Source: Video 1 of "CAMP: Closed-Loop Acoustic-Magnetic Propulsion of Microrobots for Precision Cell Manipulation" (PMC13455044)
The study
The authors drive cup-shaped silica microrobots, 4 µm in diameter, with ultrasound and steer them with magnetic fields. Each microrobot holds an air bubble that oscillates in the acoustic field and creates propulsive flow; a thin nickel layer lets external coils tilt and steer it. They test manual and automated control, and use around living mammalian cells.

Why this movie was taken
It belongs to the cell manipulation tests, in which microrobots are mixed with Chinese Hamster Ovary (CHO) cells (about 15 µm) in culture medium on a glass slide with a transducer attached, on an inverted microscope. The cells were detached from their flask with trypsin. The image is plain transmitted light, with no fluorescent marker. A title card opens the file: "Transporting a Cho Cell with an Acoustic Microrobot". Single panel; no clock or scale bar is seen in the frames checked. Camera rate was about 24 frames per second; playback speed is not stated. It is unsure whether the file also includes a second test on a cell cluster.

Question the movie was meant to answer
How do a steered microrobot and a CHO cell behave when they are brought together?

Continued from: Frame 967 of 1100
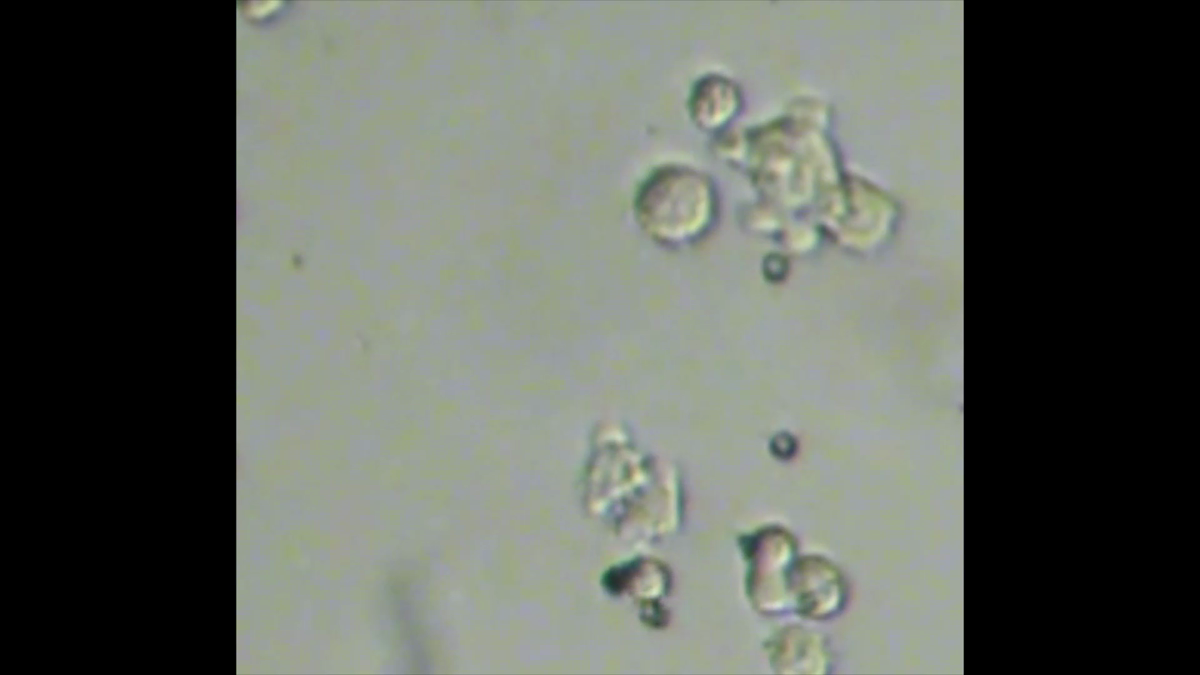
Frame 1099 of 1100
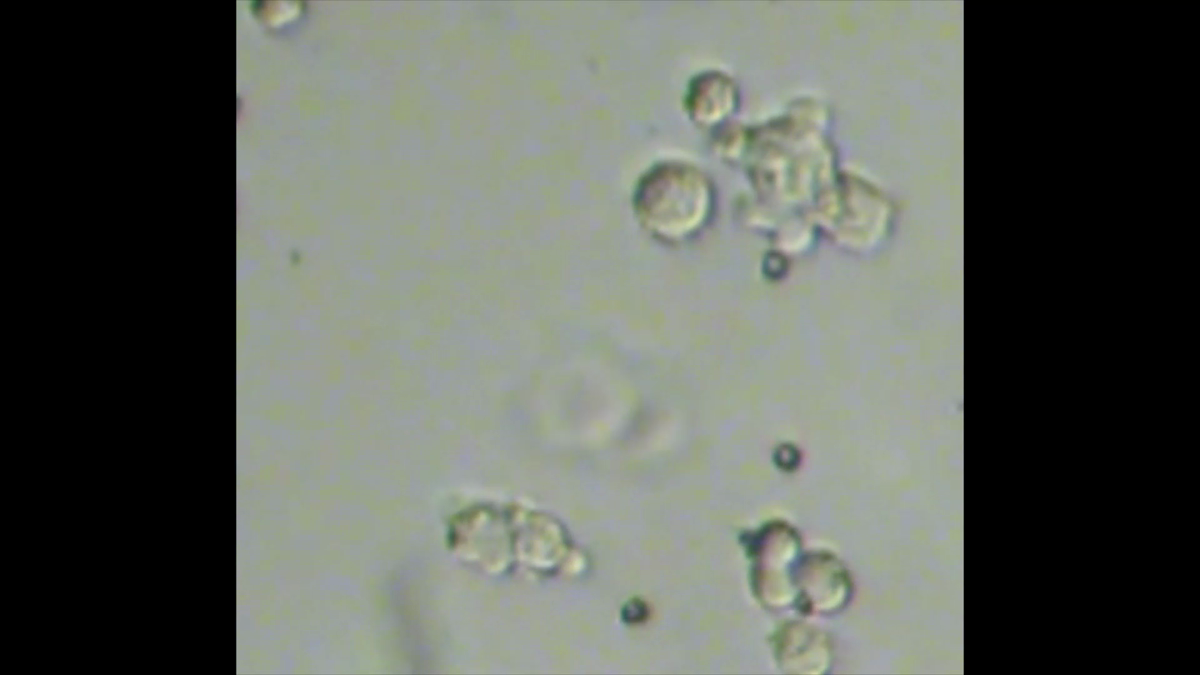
The carrier and the CHO pair part company, but the two large cells stay joined. The carrier, now driven by one cup, draws the pair up to the lower chain and then reverses. With its cup behind it and apparently touching the pair, it first pushes the cells back, then moves off sideways with the pair swinging round to trail it. A tether can pull but not push, so contact or flow must do part of the work.

The carrier next stalls beside the pair while its cup swings to the side facing them. It darts away with the pale body ahead, about two and a half times faster than before, and leaves the field within a third of a second of playback, while the pair hardly moves. A weak tether that broke or an acoustic or flow attraction that was outrun would both fit, since no neck shows at parting. If the small pale body is a cell, its separation from the pair may be the one the title meant.

The pair settles as two rounder bodies with a distinct cleft, its end lobe still attached. This fits cortical rounding, or simply tumbling flat, so the contact outlasted the tow. It then creeps the same way as a faster defocused body, suggesting gentle flow away from the glass and no re-anchoring.

The cup lost by the carrier stays put throughout. Cell survival remains untested.

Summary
Trypsin-freed CHO cells have lost most of their anchorage, so a bubble-driven microrobot about a third of their apparent width can move them through viscous medium. Times are playback at about 24 frames per second; the transport and release clips are marked three times real speed, the separation clip is not marked.

From about 4 to 17 s, one robot carries a round cell away from a cluster, through reversals, back to the cluster and off again. The robot often leads, so it probably pulls. The cell is drawn into a teardrop under load and rounds up within a fraction of a second, as an elastic cortex would allow, while the cluster stays put. At about 18.5 s the cell is parked, though nearby cups keep turning as if the steering field still moves. At about 24 s robot and cell move apart; after two returns the robot darts past the cell and leaves the field, and the cell stays behind.

In the separation clip (about 29–46 s), a small pale body bearing two cups leads a CHO pair across a gap and loses one cup on the way. It then pushes and leads the pair back, swings its remaining cup to face the pair and darts away, and the two large cells stay joined. Slight common drift and defocused passing bodies show some flow there.

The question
The movie answers partly. Brought together, robot and cell couple closely enough for the cell to follow changes of heading, shown most clearly in frames 91–136 and 136–412. The coupling can be undone: frames 538–598 show the cell parting, round and without visible blebs, while the robot leaves. The cell shifted by most of its diameter after first parting, then held still for less than a second of real time before the clip stopped, so stable placement is unproven.

Separation is weaker. In frames 691–1099 the carrier and pair part, but the two large cells do not. If the small pale body is a cell, it may be the intended separation. The frames do not settle whether adhesion, acoustic attraction or flow makes the grip, and they do not test survival.

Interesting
First, the robot–cell link may include a membrane tether. Between frames 274 and 412 a pale neck seemed to join a robot to its cell across a gap, and later a pair followed its carrier across another. Yet at release robot and cell moved apart in opposite directions, and the late carrier also pushed its pair, neither of which a tether would do. Confidence is low to moderate, because flow or acoustic attraction could contribute. Labelling membrane and actin, and repeating with non-stick-coated cups, would test it.

Second, the CHO pair's bond outlasted towing, pushing and tumbling, whereas the transported cell left its cluster easily. CHO cells do not make classical cadherins [PMC3514636], so the pair could be unfinished daughters or share other trypsin-resistant adhesion or sticky DNA. I am fairly sure the bond persisted, but unsure of its nature. Midbody and DNA stains, DNase, and calibrated pulling would separate these.

Third, pale lobes on the large cluster, one growing between frames 829 and 967, may be blebs where membrane left a stressed cortex. Confidence is low to moderate: the lobe swelled while its surroundings held still, but a rotating fragment could look alike. Annexin V, a viability dye and myosin inhibition, with ultrasound on and off, would show whether trypsin or the drive harms cells.

